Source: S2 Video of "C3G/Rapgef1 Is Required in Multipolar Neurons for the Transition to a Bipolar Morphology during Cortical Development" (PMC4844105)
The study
C3G, encoded by Rapgef1, is an activator (GEF) of the small GTPases Rap1A and Rap1B. The authors inactivate Rapgef1 conditionally in embryonic mouse cortex and study neuronal shape, process formation and migration. Newborn cortical neurons normally pass from a multipolar form (several dynamic processes) to a bipolar form.

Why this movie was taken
It is the Rapgef1-deleted condition; a matching movie shows wild type. Rapgef1 flox/flox E13.5 brains were electroporated ex vivo with pEF-Cre (active already in progenitors), pEF-LPL-LynN-EGFP and pTα-LPL-H2B-mRFP, then sliced (300 µm). Cre deletes the floxed gene and switches on both reporters. Green: LynN-EGFP, showing cell outlines. Red: H2B-mRFP, nuclei of neurons; overlap looks yellow. Single panel, confocal maximum projection of 10 planes 8–10 µm apart. The arrow marked PIA points to the pial surface (up); the ventricular side is down. One frame every 30 min; clock in h:min, 00:00 to 25:30, with 00:00 being 30 h after electroporation. Scale bar length is not stated for the movie.

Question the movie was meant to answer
How do the shape, processes and position of a neuron lacking C3G behave over about a day?

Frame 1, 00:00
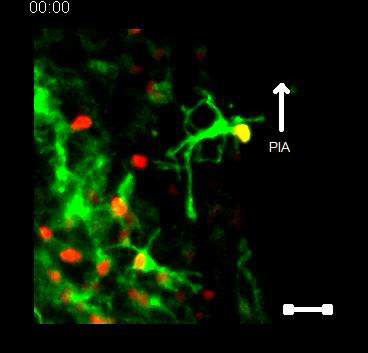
Cortical neurons are born from progenitors near the ventricle, sample their surroundings as multipolar cells, and normally settle on one pia-directed leading process and a trailing process, often the future axon, before migrating outward. In other work, Rap1 supports this switch, partly by maintaining N-cadherin at the cell surface, so the movie asks whether neurons can make it without C3G, which activates Rap1. Cre acted from the progenitor stage, so these neurons probably inherited the deletion, although the reporters show recombination of their own plasmids and not loss of C3G protein.

Thirty hours after electroporation, the best-isolated neuron is clearly multipolar. LynN-EGFP outlines a thick, sideways-lying cell body or main trunk with several branched neurites, while its H2B-mRFP nucleus sits at one end. Its longest neurite runs toward the ventricle and ends in a swelling, possibly a growth cone; the pia-side branches are thin and curved, with no dominant leading process. A deeper neuron also extends several processes, whereas a neighbour above it has one stout, roughly pia-directed process, so the population is not uniform. Young wild-type neurons are multipolar too, so this shape alone is not a defect; what matters is whether it persists.

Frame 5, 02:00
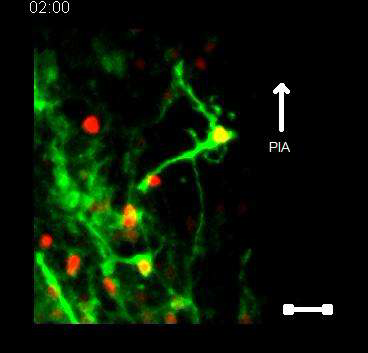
The C3G-deficient neuron is far from frozen: it keeps building and dismantling neurites, but has not settled on one leading process. Its ventricle-directed neurite lengthens sharply in the first half hour, losing its swollen tip, and then persists as a thin thread, perhaps an early axon. The pia-side branches are less stable. They shorten by 01:30, then within 30 minutes LynN-EGFP outlines a thick, forked pia-directed process and a second thick process running obliquely toward the ventricle. Such speed suggests that actin and microtubule growth still work, while the choice of a single front remains unresolved.

The H2B-mRFP nucleus draws back toward the branching trunk early on but makes no net progress toward the pia. The deeper neuron also swaps its dominant process from one side to the other, and its upper neighbour's stout process thins, so that apparent polarity was not stable. Two hours of such exploration could still be normal multipolar behaviour.

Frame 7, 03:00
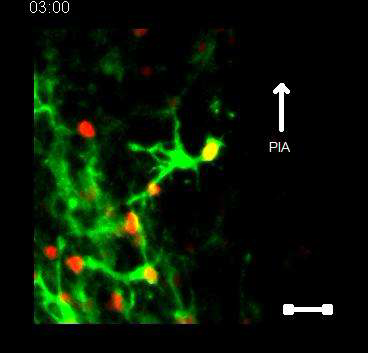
The C3G-deficient neuron gives up both of its earlier axes and gathers its cell body into a new branching centre. The thick pia-directed process thins to a thread within 30 minutes and is gone by 03:00, while the oblique trunk first stays extended. The trunk then swells beside the nucleus, and LynN-EGFP outlines several branches radiating from the swelling, one of them toward the pia. The long ventricle-directed neurite shortens to a stub, so the earlier suggestion of an early axon no longer holds.

The H2B-mRFP nucleus elongates and shifts toward the swelling, about half its own width sideways and as much toward the ventricle, well beyond the movement of neighbouring nuclei. A narrow neck still separates it from the swelling. In normally migrating neurons, a swelling ahead of the nucleus contains the centrosome and precedes nuclear pulling; the same machinery may be working here, but without a stable pia-directed axis.

The deeper neuron similarly thins its sideways process, then rebuilds a thick one. Process renewal remains vigorous; its persistence is what is lacking so far.

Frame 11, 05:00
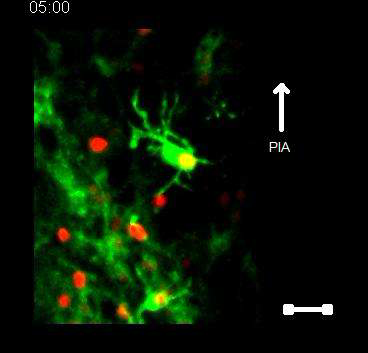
The C3G-deficient neuron completes the nuclear step it had set up, so moving the nucleus still works; choosing and keeping a direction is what fails. The H2B-mRFP nucleus waits behind its narrow neck at 03:30, passes into the swelling by 04:00, and by 05:00 sits rounded in one compact cell body with only a short spur behind it. This supports the earlier reading of a swelling that precedes nuclear pulling, but the movement is sideways: the nucleus's small ventricle-ward shift is matched by neighbouring nuclei, suggesting tissue drift.

A thick pia-directed process forms by 04:00, forks, and is replaced by several thin branches by 05:00. The opposite long neurite shortens over the same hour. Probably the cytoskeleton builds leading processes but adhesion or polarity signals do not stabilise them, though one deleted cell cannot prove C3G is the cause.

The deeper neuron likewise exchanges its sideways trunk for a ventricle-directed one, then sprouts around its cell body.

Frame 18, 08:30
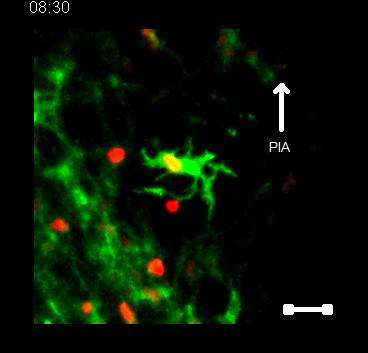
The C3G-deficient neuron now reverses its sideways axis, so what it lacks is still a lasting front, not the ability to polarise briefly. By 05:30 its pia-side branches have given way to one stout pia-directed process and a sideways one; by 06:00 a branched process grows from the other flank. At 06:30 the cell comes near bipolar form, with a thick pia-directed process opposite a thinner ventricle-directed one, but by 07:00 it is compact and spiky, with one curved, pia-directed neurite. Within an hour that neurite thins and disappears, while a thick trunk extends sideways and sends branches toward the ventricle.

By 08:30 the trunk has shortened and LynN-EGFP fills a swelling at its base, with the elongated H2B-mRFP nucleus on the side opposite the trunk, a mirror image of 05:00. This may prepare another sideways nuclear step. Allowing for tissue drift, the nucleus has moved sideways by more than its own width, with no clear pial advance.

Competing fronts probably win only briefly because adhesion or Rap1-dependent signals fail to reinforce them, though wild-type multipolar cells also wander. The deeper neuron leaves the field after 06:30, so it no longer serves as a comparison.

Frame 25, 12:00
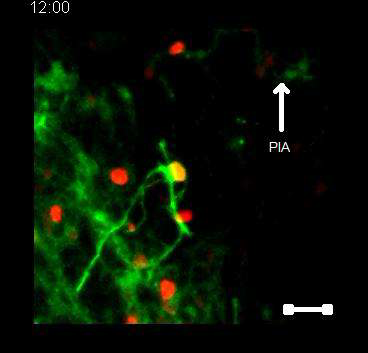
The C3G-deficient neuron comes closest so far to bipolar form, then loses its front within an hour. The sideways trunk retracts by 09:30, so the nuclear step I anticipated does not happen. A neurite on the opposite flank meanwhile grows quickly, turns toward the ventricle and carries a swollen tip, probably a growth cone. By 10:00 LynN-EGFP outlines a forked pia-side swelling, and by 11:00 one stout pia-directed process lies in line with the elongated H2B-mRFP nucleus, opposite two long ventricle-directed neurites.

The nucleus does not enter that process. The process is a stub by 11:30 and a thin, bulb-tipped thread by 12:00, while the nucleus rounds up off-axis and one ventricle-directed neurite thickens. Neighbouring nuclei drift, so a small relative advance cannot be excluded, but there is no clear pial translocation.

Neurite elongation, possibly axon-like, thus seems separable from stabilising a leading process. Weak N-cadherin-dependent anchorage could explain this, but adhesion is not visible here, and the ventricular neurites have yet to outlast the earlier one.

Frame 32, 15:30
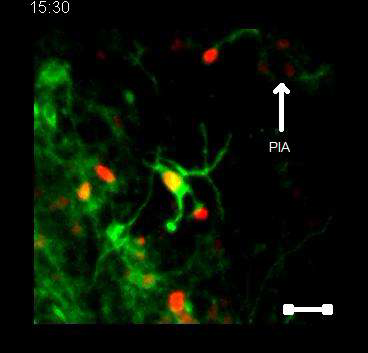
The C3G-deficient neuron reverses its front again, first committing to the wrong pole. By 12:30 the pia-side process is gone and the H2B-mRFP nucleus caps a thick, forked trunk aimed at the ventricle. As that trunk becomes a broad LynN-EGFP-filled swelling by 14:00, the nucleus slips ventricle-ward into its base, by roughly half to one nuclear width relative to neighbouring nuclei, then stalls. Pulling thus seems to engage but not to complete a step. A thick pia-side process then grows by 14:30 and splits into thin branches within an hour, while the ventricular trunk shrinks to a bulb-tipped neurite, probably retracting.

The oblique neurite thins but persists, outlasting the earlier one. It could be an axon, although its far end merges with other labelled cells.

Near the pia-side edge, another reporter-positive neuron moves its nucleus sideways beyond local drift, stretching at 13:00 along a process that runs out of the field. If it too lost C3G, its nuclear pulling survives. From the ventricular side, an unseen cell sends in a bulb-tipped neurite that advances pia-ward by more than two nuclear widths per half hour between 13:00 and 14:00.

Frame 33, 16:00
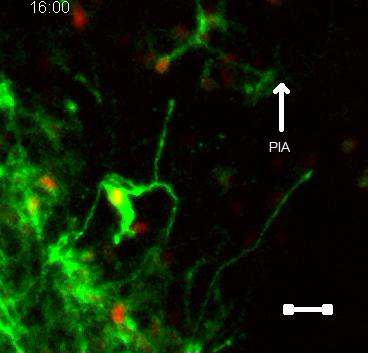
The C3G-deficient neuron reinvests in both poles at once, so the contest between fronts continues. The ventricle-directed neurite, bulb-tipped and slender at 15:30, is now a broad LynN-EGFP-filled trunk ending in two short tips. My reading that it was retracting was therefore wrong: it probably refilled with cytoplasm and membrane, a change too large to be explained by the brighter signal after the field was reset. On the pia side, two short branches give way to one long, straight branch, while its sibling still curves toward the ventricle. This suggests rapid microtubule-supported extension and pruning without one pole silencing the other.

Measured against neighbouring nuclei, the H2B-mRFP nucleus has barely moved; its apparent displacement comes from the reset. The thin oblique neurite persists.

The neuron nearer the pia keeps its process, which visibly forks in the wider view. The long neurite that grew in from the ventricular side shows its tip, but the earlier field edge may have hidden it, so further growth cannot be inferred.

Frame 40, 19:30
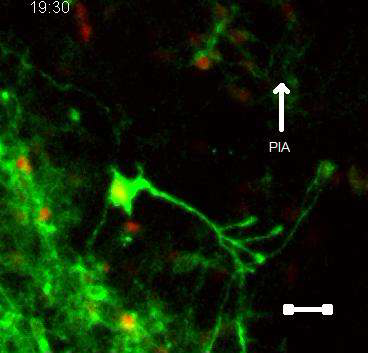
The C3G-deficient neuron puts most of its growth into one long neurite, but it points sideways and toward the ventricle and splits at its end instead of leading the cell outward. The straight pia-directed branch shortens from 16:30, its curved sibling withdraws, and a bulb-tipped branch from the same trunk extends rapidly between 17:00 and 18:30. At 18:30 its tip overlaps the long neurite that another cell sends from the ventricular side, though contact cannot be told from overlap. By 19:30 the branch ends in a fan of bulb-tipped twigs, probably growth cones after tip splitting.

The ventricular trunk collapses, briefly refills at 18:30, then shrinks to a spur. The oblique neurite thickens at 16:30 and then dwindles to a faint thread, weakening its axon reading. Another thin neurite, running from near the soma's pia side, extends away until its tip leaves the field by 17:30; its parent cell is unclear. Meanwhile the H2B-mRFP nucleus stays put, so a dominant neurite alone does not trigger nuclear pulling.

By contrast, the neuron nearer the pia moves its nucleus sideways toward its fork, well beyond tissue drift, as the connecting process shortens. The other cell's long neurite advances toward the pia by 17:30, then pulls back.

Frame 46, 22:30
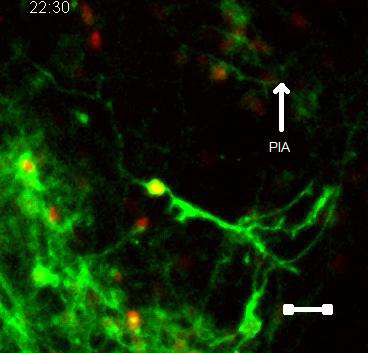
The C3G-deficient neuron now moves its nucleus along the long sideways neurite: the trunk behind the fan survives, and the nucleus follows after a delay. The H2B-mRFP nucleus advances by 20:00, pauses, then moves again by 21:30, well beyond local drift but without clear pial gain. LynN-EGFP fills a swelling ahead at 21:00; by 22:30 a narrow neck separates it from the nucleus as the rear protrusions withdraw, leaving a small, rounded soma. Probably traction from the front coupled to contraction behind still works, but along a misdirected axis. A brief pia-side spike at 20:00 loses out; the oblique neurite vanishes. By 21:30 to 22:30 the soma's rear tapers toward the thin neurite that grew past the field edge earlier, so that neurite may be its trailing axon, although the link is faint.

The fan is remodelled, and by 22:00 a thick branch turns toward the pia, perhaps beginning to correct the axis.

A second neuron enters from the ventricular side by 21:30, then nearly stalls. The other cell's long neurite is probably its leading process, as may be threads I assigned to the fan; it re-extends toward the pia by 20:00 and thins after 21:00.

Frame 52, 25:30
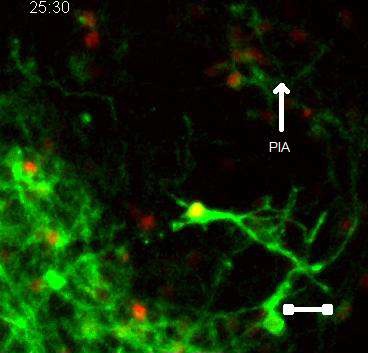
The C3G-deficient neuron completes another nuclear step, but it goes sideways and toward the ventricle. By 23:00 the stretched H2B-mRFP nucleus has jumped about two of its own widths, passing the neck into the swelling; the neck now lies behind it. It edges further by 23:30, then stalls and rounds up by 24:30. Neighbouring nuclei hold still or drift slightly pia-ward, so the ventricle-ward loss is real. Pulling and rear contraction probably still work, steered by a misoriented front.

The pia-turned branch I thought might correct the axis extends until about 23:30, then shortens and thins; another pia-side branch peaks at 24:00 and also withdraws. Meanwhile the ventricle-directed arm is thick again at 25:30, and the soma has regrown rear spurs. The thin rear neurite stays in place as the soma moves off and can no longer be traced to it by 23:30, weakening its axon reading.

The second neuron keeps a stout pia-directed process but shifts mainly sideways.

After a day, the main neuron extends processes and moves its nucleus, yet never sustains a pia-directed front. This fits poor Rap1-dependent stabilisation, but attributing it to C3G requires the wild-type movie and more cells.

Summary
Newborn cortical neurons explore with several neurites, stabilise one pia-directed leading process, and pull the nucleus behind it. The Cre-electroporated neuron followed here kept exploring and stepping without keeping a pial front. It was multipolar at 00:00 and repeatedly rebuilt its neurites. Between 03:00 and 05:00 its H2B-mRFP nucleus passed a narrow neck into a swelling, but sideways. After a brief near-bipolar shape at 06:30, its axis turned sideways the other way by 08:30. It came nearest to bipolar form at 11:00, with one stout pia-directed process opposite ventricle-directed neurites, but that process was a stub by 11:30. Its nucleus then slipped partway into a ventricular trunk by 14:00 and stalled, and both poles competed until 16:00. From 17:00 a long neurite grew sideways and ventricle-ward, fanning out by 19:30. The nucleus followed it between 19:30 and 23:30, and the cell was still branched at 25:30. Neurite growth and nuclear movement therefore persisted, while pia-directed polarity did not. Poor Rap1-dependent adhesion or polarity signalling probably explains this, but neither was imaged.

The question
The movie answers this partly. Over 25.5 hours, the neuron stays multipolar or only briefly polarised: frames 00:00, 05:00, 12:00 and 25:30 show different sets of neurites, and the 11:00 process disappears within an hour. It is neither static nor unable to grow. Its nucleus moves sideways (03:00–05:00, 19:30–23:30), with no clear pial advance once tissue drift and the field reset at 16:00 are considered. In the matching wild-type movie, a neuron settles on a pia-directed process at about 5.5 h, its nucleus moves roughly 25 µm pia-ward between 6 and 7.5 h, and a trailing neurite formed by 9 h is still there at 22.5 h. The contrast fits a failure to complete the multipolar-to-bipolar switch. However, one well-resolved cell per condition and no proof of C3G loss in it cannot establish cause or frequency. Other work is divided: C3G mutants arrest as multipolar cells with low Rap1-GTP (PMC4231986), whereas C3G knockdown left multipolar exit intact and RapGEF2 knockdown blocked it (PMC4164783).

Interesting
1. Swellings preceded nuclear steps at 03:00 and 21:00, but not at 08:30 and only a partial one at 14:00. Centrosome positioning or nuclear coupling may fail intermittently. Confidence is moderate for the pattern, low for the cause. Imaging centrosomes, microtubules and myosin II in mutant and wild-type cells would test this.

2. Candidate axons were not secured: the first long neurite shortened by 03:00, and the oblique one seen around 12:00 vanished by about 20:30. A third thin neurite lasted from about 16:00 to the end, but its link to the soma was faint and lost by 23:30. Axon commitment may also be unstable. Confidence is low, because thin neurites can leave the imaged depth or merge with others in the projection. Kinesin-1 motor-domain reporters and axonal staining, with rescue by active Rap1, would test it.

3. The dominant neurite's tip met another cell's long neurite in projection at 18:30 and then split into bulb-tipped twigs by 19:30, yet its trunk still guided the nucleus. C3G may restrain tip branching as well as select a front, or contact may have triggered the splitting. Confidence is moderate for branching, low for either cause, since the two processes may only overlap. Sparse labelling, branch counts against wild type and C3G re-expression would test this.

